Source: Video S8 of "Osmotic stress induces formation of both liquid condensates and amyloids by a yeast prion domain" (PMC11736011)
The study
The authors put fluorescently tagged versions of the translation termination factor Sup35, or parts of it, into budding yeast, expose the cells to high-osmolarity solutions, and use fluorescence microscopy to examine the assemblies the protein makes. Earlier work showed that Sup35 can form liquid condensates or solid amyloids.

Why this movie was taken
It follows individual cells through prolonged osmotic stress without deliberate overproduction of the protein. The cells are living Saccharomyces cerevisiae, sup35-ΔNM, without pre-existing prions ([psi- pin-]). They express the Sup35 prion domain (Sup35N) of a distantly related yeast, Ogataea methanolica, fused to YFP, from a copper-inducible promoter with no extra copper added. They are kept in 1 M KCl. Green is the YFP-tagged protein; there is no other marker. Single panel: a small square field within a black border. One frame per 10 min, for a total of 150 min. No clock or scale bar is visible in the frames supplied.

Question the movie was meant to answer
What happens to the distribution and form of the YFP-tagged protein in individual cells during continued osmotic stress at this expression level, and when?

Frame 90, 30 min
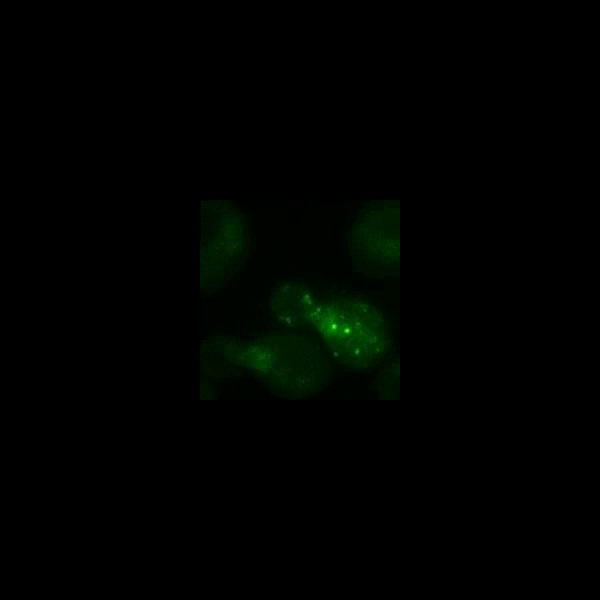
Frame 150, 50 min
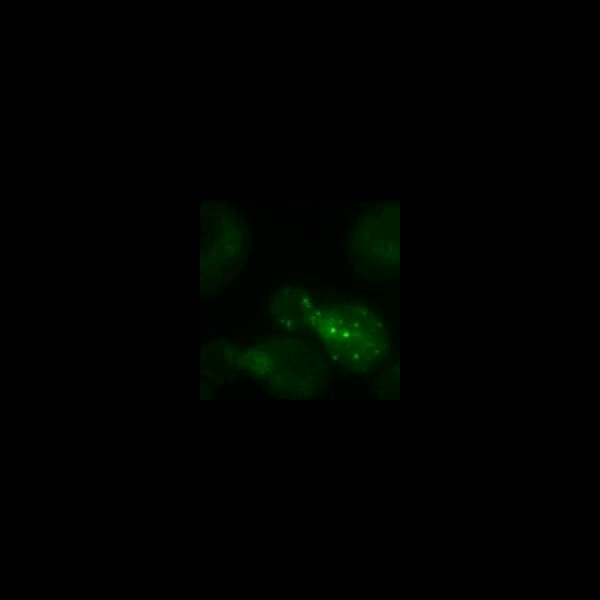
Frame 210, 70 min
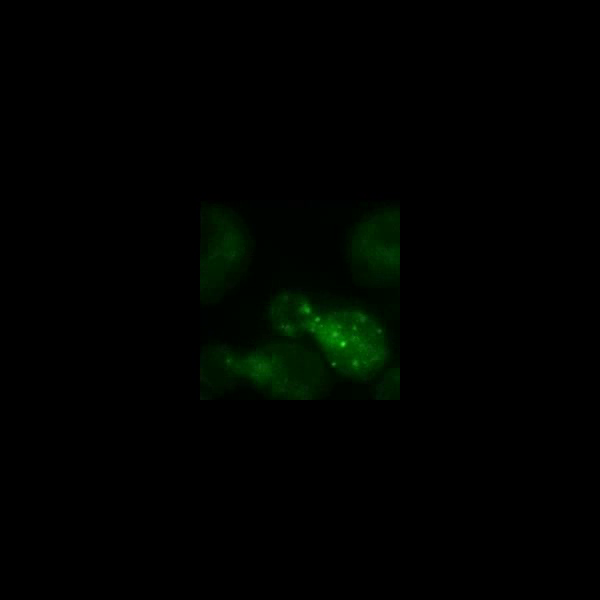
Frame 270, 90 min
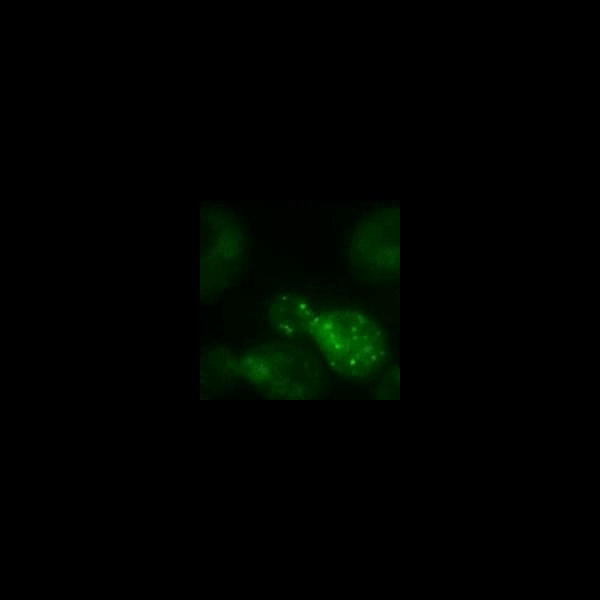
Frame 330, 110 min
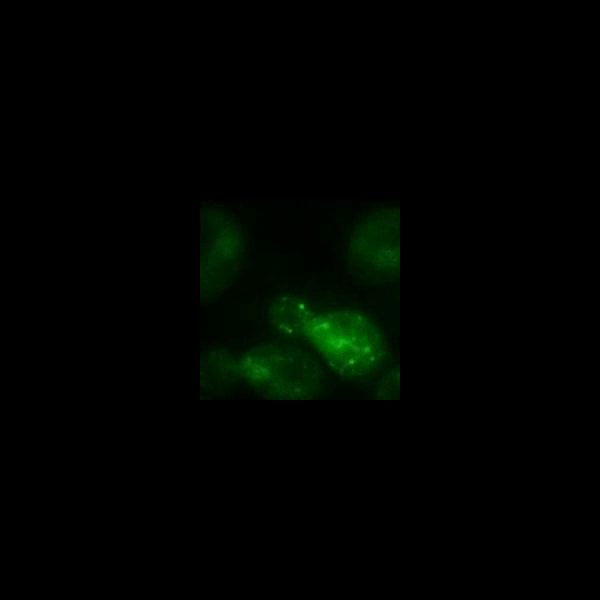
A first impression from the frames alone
The two swinging foci may already have been joined, with one arm of the first streak lying along the line between them. Seen: from 50 to 90 min the pair turns as a unit while the gap narrows only modestly; at 100 min a V-shaped streak appears with its vertex near the deeper focus and one arm pointing to where the neck-side partner had faded. Inference: two bodies turning together at nearly constant spacing may be linked by a thin fibre too dim to see above the soluble pool, so nucleation could precede the visible switch by tens of minutes. Riding on the same organelle is the main alternative, and tilting through the focal plane could explain the narrowing.

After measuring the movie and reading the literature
No detectable fibre joins the two moving dots
In one stressed yeast cell, two bright protein dots swing around each other, but mostly one dot moves at a time and no thread between them stands out before 90 minutes at the earliest, so an earlier hidden link is not supported, though a very thin one cannot be ruled out.

The idea is that two bright condensates in one stressed mother cell were already tied together by an invisible amyloid fibre tens of minutes before filaments appeared. The decisive tests, fine time steps and 3D stacks, cannot be run on this movie: it holds 15 single-plane images, and everything below concerns one pair in one cell.

Part of the observation stands. The line joining the foci turns from about 17 to 51 degrees between 50 and 70 min while the gap stays at 12.6-13.8 pixels, and a branched streak appears near the deeper focus at 100 min.

Turning as a unit does not stand. Relative to peripheral foci, one member takes the larger step in 4 of 4 intervals, by 1.8 to 5.5 fold, and they move in opposite directions in only 1 of 4. Against my reading, the three largest steps run across the pair, as around a hinge, and independent steps would keep the gap this stable in only 5-9% of simulations. The gap is still not exceptional: it ranks 8th and then 12th of 21 pairs for steadiness. After 70 min the neck-side focus cannot be identified with confidence; one choice nearly doubles the gap.

The search for a bridge finds none at 60-80 min, when an added line of 10 (20 at 80 min) grey levels would have ranked first from both ends. Weak excesses at 40-50 min do not rank first. At 90 min a faint band ranks first from one end only and may be the visible filament starting one interval early. The test recognises the 100 min streak, but missed 6 of 10 visible filament segments, so thin or curved links remain possible. The streak's near arm points about 30 degrees away from where the partner was last seen.

In S9 a comparable pair stays fixed for 11 of 11 time points with no line between, and filaments arise elsewhere. S6 shows no turning pair by eye.

The favoured reading is separate condensates shifting within confined cytoplasm, followed by filament growth near one. Independence and confinement are inferred. The source paper's Fig. 9, Fig. 6 and Fig. S4 show conversion, not this motion. Lines growing from one Sup35 dot, and mobile or coalescing foci, are known. Nothing firm is left as new.

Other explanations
1) A thin fibre links the pair from about 50 min (the reader's reading). For: across-pair steps and fairly stable gap, which a hinge would give; excesses at 40-50 min about twice their error. Against: no line at 60-80 min, where a 10-20 grey line would rank first; at 50 min a line 20 deg off scores higher; gap falls by a third from 10 to 90 min; foci move one at a time. A thinner, curved or tilted link stays possible. About 10%.
2) The visible filament begins one interval early (90 min), from about (332,336) to B, with no earlier link. For: 14.2 +/- 3.5, first of 18 from A's side. Against: barely above the null maximum (17.2 v 16.1), second from B's side, on a mottled bright pool. About 15%.
3) Both ride on one rotating organelle. For: both border dark areas; opposite steps in 1 of 4 intervals. Against: unequal steps in 4 of 4; no marker. About 7%.
4) Focus or tilt alone. For: separate brightness changes in a single plane. Against: the peripheral foci stay rigid to about 1 px. About 3% alone, more as a contributor.

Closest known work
Nearest: PMC4287349 (passages opened): Sup35 lines extend from one perivacuolar early dot while other dots disappear. Same: a line arising at one of several foci. Differs: S. cerevisiae protein, [PIN+], overproduction; no pre-existing link in the passages read.
PMC5427932 (passages opened): 92 cells in 3D time-lapse; early foci may be mobile, grow in two directions into rings or lines, and several can coalesce into one line. Differs: no paired turning or hidden bridge.
PMC12262303 (passages opened): hyperosmotic DCP1A condensates constrained by ER tethering. Same: confinement of osmotic condensates. Differs: another protein and cell type.
PMC13566377 (passages opened): Sup35 deletion analysis; no such motion in the passages read.
PMC10533390 (abstract opening only): fibrils promoted at condensate interfaces in vitro.
Left as new: only the untested idea of a link between two condensates before visible filaments, which is not supported here.

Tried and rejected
Held frames: 15 time points, not 450. Saturation: none in the sampled images before 140 min, then 5 pixels. Drift: removed with four peripheral foci (rms 0.5-1.1 px). The two-spot-plus-line fit alone looked suggestive at 40-50 and 90 min, but rotated lines scored as high except from A's side at 90 min. The first positive control on the curved tail failed (-1.9) and the repeat on 10 visible segments missed 6, so the negative is limited. Void intensities at fixed points are not used. First contact sheets included blank space and were replaced (then 9).

